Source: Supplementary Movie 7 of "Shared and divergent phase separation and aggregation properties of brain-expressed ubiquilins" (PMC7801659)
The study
Ubiquilins (UBQLN1, 2 and 4) are related proteins that help cells handle unwanted or misfolded proteins. The authors compare how the three proteins assemble, using purified protein fragments, transfected human cells and human brain tissue.

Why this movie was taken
It is one of a set of live recordings of puncta (bright spots of concentrated protein) made alongside photobleaching experiments. Here the protein is wild-type human UBQLN4 fused to eGFP, overexpressed by transient transfection, apparently in HEK-293T cells (the line used for the live-cell work; the movie's caption does not name it). Grey level is eGFP fluorescence, so brighter means more tagged UBQLN4. It is a single, very small cropped view (24 by 24 pixels, 101 frames). Live imaging in the paper used a confocal microscope with a 40x water lens. The scale bar is stated as 2.5 µm; the frame interval for this movie is not stated. No bleaching is mentioned for this movie.

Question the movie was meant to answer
How do UBQLN4 puncta in a living cell behave over time in number, shape, size and position, and does this resemble liquid or solid material?

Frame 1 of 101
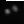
UBQLN4 is a shuttle protein of the quality-control system. From work on ubiquilins generally, its C-terminal UBA domain binds ubiquitin on tagged proteins, its N-terminal UBL domain docks on the proteasome, and the STI1-rich middle binds chaperones and exposed hydrophobic segments and helps the protein self-associate. Many weak contacts of this kind can gather ubiquilin into membraneless condensates. UBQLN2 does this as a liquid, with ubiquitin binding tending to dissolve the droplets; whether UBQLN4 behaves the same way is what this movie tests. Liquid bodies should round up, drift and fuse on contact, while solid aggregates should keep their shapes and stick without merging.

At the start, the cell already holds UBQLN4-eGFP in two separate bodies about a micrometre apart, each somewhat under a micrometre across if the bar is complete. Little signal lies between them, so most of the visible protein is in the puncta, although a dim soluble pool could fall below the display range. One body is compact and brighter; its neighbour is dimmer and elongated, which could mean an irregular solid, a deforming droplet or two unresolved puncta, since both are near the optical limit. Overexpression probably favours assembly, and one frame cannot separate liquid from solid.

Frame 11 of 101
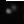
The two UBQLN4 bodies are mobile and have drawn closer without fusing. Their centres, about 1.1 µm apart at first, are now about 0.9 µm apart, and both bodies contribute about equally: each has moved roughly 0.15 µm toward the other. The gap between them grows shallower but persists, so contact is not established. Diffusion through crowded cytoplasm or passive carriage by cell movement could explain this; the approach need not mean attraction.

The dimmer body also fades, mainly in the second half of the interval. At the start it was broader than its neighbour and held about as much total signal; it now holds a little over half as much, although its width has hardly changed. Its neighbour holds its brightness, which argues against general photobleaching. The fading body is probably leaving the focal plane, although loss of UBQLN4 to the surrounding pool is possible; the neighbour shows no clear gain that would suggest transfer. Both outlines fluctuate between frames, so the earlier elongation is weak evidence about material state. Mobility alone fits liquid droplets or small solid particles.

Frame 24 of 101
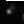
The UBQLN4 bodies keep moving but stay separate. The dimmer one closes in further, to roughly 0.7 µm centre to centre if the bar is complete, while its brighter partner shifts only slightly. Their blurred edges nearly touch, yet two peaks remain, so proximity has not led to fusion. This is only weak evidence against a liquid, because the bodies may lie at different depths and never touch.

The dimmer body fades further and becomes more diffuse, which suits drift out of focus better than shrinkage in place, although gradual dissolution is still possible. The brighter body shows no gain beyond its frame-to-frame flicker, so there is no sign that it is absorbing UBQLN4 from its neighbour.

A third body gradually emerges at the far edge of the view and is cut off by the crop. It is probably an existing punctum drifting in; new assembly there cannot be excluded.

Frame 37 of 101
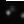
The UBQLN4 bodies remain separate and keep wandering, now partly together. The original pair holds position until about two-thirds of the way through the interval, then both bodies shift the same way by roughly 0.15 to 0.2 µm. Their spacing fluctuates between about 0.65 and 0.8 µm, so the earlier approach has stalled. The third body instead moves farther into view and slightly the other way, so uniform cell or stage drift cannot explain everything. Local cytoplasmic movement may carry the pair, or they may be loosely linked.

In several single frames the gap between the pair closes completely, and each time two peaks return. The brighter body shows no lasting gain. These brief approaches leave no lasting join, which hints at limited coalescence, though a depth difference could still keep the bodies apart.

The dimmer body no longer fades but regains about a third of its signal. A body that is dissolving should not recover this way, so movement back toward the focal plane is the likelier reading, although uptake from the soluble pool is possible. The newcomer looks more compact as more of it enters, favouring arrival over local assembly.

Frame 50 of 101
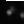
The UBQLN4 bodies crowd closer but still do not coalesce. Spacing in the original pair holds near 0.8 µm for the first half of the interval, then closes to about 0.65 µm, mainly because the brighter body wanders toward its dim neighbour. The two peaks stay resolved until then; in the last few frames the gap fills, reopens and fills again, and the dim body becomes a distinct shoulder. A liquid pair in true contact would be expected to merge and round up, so this could be the first intermittent contact, or a depth difference could still keep the bodies apart.

The dim body continues to regain signal through the first half of the interval and then slips back a little, while its partner's total stays steady. That suits drift through the focal plane better than dissolution.

The brighter body briefly looks notched early on, then rounded again; so short-lived a change near the resolution limit is not evidence of droplet relaxation. By the end it is broader with a lower peak, with no loss of total signal. The third body also dims somewhat as it moves farther into view, probably through a change in focus. Its inward movement with a nearly whole, rounded profile further supports arrival over local assembly.

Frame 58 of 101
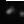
The two UBQLN4 bodies now make lasting apparent contact and may be starting to coalesce. The gap that had been closing and reopening stays filled throughout, and by the end the brighter body is stretched toward its partner, with the dim one reduced to a shoulder on a single, continuous profile about 1.3 µm long and 0.8 µm wide. In a liquid pair, exchange of UBQLN4 through a neck would be drawn out by surface tension and followed by rounding. Here the joined shape has neither shortened nor widened yet, so sticking, or overlap at different depths, remains possible.

The shoulder grows brighter while the bright peak falls slightly, and the pair's combined signal stays nearly constant. This is what redistribution of UBQLN4 within a joined body would look like, but closer overlap of two intact bodies, or better focus on the dim one, would do the same at this stage.

The brighter body and the third punctum both move about 0.2 µm the same way while the far edge of the dim body barely moves, so local movement of cell contents probably pushed the pair together. My earlier lean toward poorly fusing material is weakened: the bodies may simply not have made lasting contact before.

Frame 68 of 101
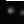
The two UBQLN4 bodies now behave like a coalescing liquid pair. The stretched profile shortens from about 1.3 to 1.0 µm while it widens from about 0.8 to 1.0 µm, and its long-to-short ratio falls from about 1.6 to nearly 1. Shortening and widening together are what surface tension does to merged droplets; a rigid doublet turning end-on would shorten without widening. My previous note's objection that the joined shape had not rounded therefore weakens.

The round body holds about 1.5 times the signal that the brighter body held alone and about nine-tenths of the two bodies' sum just before contact. Most of the partner's visible UBQLN4 is therefore still in it, which argues against the partner having left the focal plane. The peak does not rise, and this also favours merging: two intact bodies lined up at different depths should add to a clearly brighter centre, whereas pooled material of unchanged concentration would make a broader body of similar brightness.

Fusion is still not proven at this resolution, and a faint shoulder on the partner's side lingers until about frame 66, so mixing may be incomplete. The third punctum dims and blurs slightly too, so a focus change may add a little to the broadening. Without a frame interval, the relaxation cannot be converted into a viscosity estimate.

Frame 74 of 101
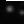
The joined UBQLN4 body stays in one piece, moves as a unit and remains nearly round, as a relaxed droplet would. Its long-to-short ratio stays below about 1.1 throughout. A slight bulge on one side comes and goes for a few frames, but it is only a few percent of the peak, and the apparent spur on the opposite flank lies in the compression noise around the scale bar. Neither is good evidence of a protrusion or of a tumbling doublet, which should show an elongated profile from time to time.

No second peak separates out, and the body's total signal stays about 1.5 times that of the original brighter body. The partner's UBQLN4 has therefore remained with it, so lasting association is well supported; whether the contents have mixed cannot be seen.

The body shifts about 0.25 µm, while the third punctum moves much less, pointing to local motion. The joined body ends slightly lower and broader with the same total signal. The third punctum meanwhile regains its sharpness, so a shared blur cannot explain why the joined body stays broad; brief movement of this body alone out of best focus remains possible.

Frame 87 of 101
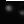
The joined UBQLN4 body holds together and stays compact, which strengthens the case for lasting association and fits coalescence. It is round for most of the interval and becomes slightly oval, at most about 1.25 times longer than wide, around frame 83 before rounding again. No second peak separates, although a chance overlap at different depths should become less likely the longer the body wanders. A soft droplet jostled by its surroundings would deform and recover this way; a stuck doublet briefly seen from the side could look similar, but the oval is much milder than the stretched shape at first contact.

The body brightens by about a quarter, peaking about two-thirds of the way through, then fades nearly to its starting level. The third punctum follows a different course, so local movement through the focal plane is the likeliest cause; further gain of UBQLN4 is not supported. Across the interval the body still holds about half as much signal again as the original brighter body, so the partner's material has not left it.

The body shifts by roughly 0.2 µm overall, while the third punctum barely moves, so it remains mobile.

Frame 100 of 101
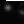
The joined UBQLN4 body stays together to the end of this interval, which further favours lasting association and fits liquid-like coalescence. It is compact and nearly round through the first half, looks slightly longer around frame 96, then rounds again as it shifts by roughly 0.15 µm overall. No second peak separates. A soft droplet jostled by the cytoplasm would behave this way, but a tightly stuck doublet changing orientation could too. The mottled, notched flank lies where compression noise from the scale bar intrudes, so it is not evidence of a protrusion, and it makes the brief lengthening uncertain.

Brightness rises and then returns to about its starting level, giving no sign of further UBQLN4 gain in this interval. Even at the end, the body holds roughly 1.4 times the signal of the original brighter body and is about a third wider, so it has kept most of the material present when the pair joined.

The third punctum ends dimmer without clearly broadening, probably by slipping out of focus, though loss of UBQLN4 is possible. A very faint fourth spot is clearest near it midway through the interval; it is probably another punctum close to the focal plane. Overall, the original pair became one mobile body, but measuring molecular exchange, for example by photobleaching, would be needed to establish fluidity.

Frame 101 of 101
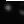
The UBQLN4 system does not visibly change in this single last step. The joined body stays in place as one compact punctum with about the same brightness, and the small differences along its mottled flank are compression noise next to the scale bar, not remodelling. The third punctum also holds its position, still dim.

The recording therefore ends with the original pair still unseparated, more than 40 frames after their apparent contact. Such lasting association makes a chance overlap at different depths less likely and fits coalescence of liquid-like condensates, probably held together by many weak contacts between UBQLN4 molecules. The peak never rose lastingly, but the body remains wider and holds roughly 1.4 times the total signal of the original brighter body, as expected if two condensates of similar concentration pooled their material. A tightly packed doublet below the resolution limit remains possible.

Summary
UBQLN4 shuttles ubiquitin-tagged proteins to the proteasome. From work on ubiquilins generally, weak contacts among its domains can also gather it into membraneless bodies (PMC13083928), which overexpression probably favours. Here UBQLN4-eGFP sits mostly in puncta from the start. The frame interval is unknown, so times are frame numbers.

At frame 1, two bodies lie about 1.1 µm apart and hold similar total signal. Both move, and they close to about 0.75 µm by frame 24 while one dims, then partly recovers by frame 45, probably by passing out of and back toward focus. The pair is mostly resolved until frame 45, with brief closures of the gap. A third punctum enters the view, probably by drifting in. From frames 46 to 50 the gap closes on and off, and from then on the pair forms one stretched profile. Between frames 58 and 68 this shortens from about 1.3 to 1.0 µm and widens from about 0.8 to 1.0 µm. The resulting body stays compact and mobile to frame 101. Its peak does not rise lastingly, but its total signal is about 1.4 to 1.5 times that of the brighter body before contact. The third punctum stays separate and dims, through defocus or loss of UBQLN4; general bleaching is unlikely because the joined body does not dim alongside it.

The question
The movie answers partly. UBQLN4 puncta are mobile throughout. The clear number goes from two to three as one enters, then to two when the pair becomes one; a very faint fourth spot shows late. Separate bodies, a stretched joined profile, shortening with widening, and a lasting round body resemble liquid-like coalescence. Total signal is nearly conserved through the join (about nine-tenths of the pair's sum), so the partner did not simply leave the focal plane. Two intact bodies stacked in depth should have given a clearly brighter centre, which is not seen. A tightly packed doublet below the resolution limit is not excluded. Rounding alone is also not proof of a permanent join: in another recording from the same study a UBQLN4 body looks compact and later divides into two. Liquid-like behaviour is favoured, with moderate confidence; internal mixing is not measured.

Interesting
The original pair stayed close from frames 24 to 50, with several brief closures of the gap before lasting contact. A depth gap, intervening cytoplasm or a resistant surface could have delayed merging. I am fairly sure of the lateral proximity, but unsure of the cause. Fast three-dimensional, higher-resolution imaging could distinguish these.

The pair shifted together between frames 24 and 37 while the third punctum moved slightly the other way. The pair may share a local flow, a cytoskeletal attachment or a loose link. Confidence is moderate for the motion and low for any link. Tracking many pairs with labelled microtubules and actin, with and without depolymerising drugs, would test this.

The joined body is broader than the original bright one but no brighter at its peak, while holding about half as much signal again. Pooling of material at a fixed internal concentration would do this, as expected of a condensate; a partial shift in focus could contribute. Confidence is moderate for the measurement and low to moderate for the cause. Three-dimensional imaging would test whether volumes add, and photoconverting one partner before contact would test mixing.

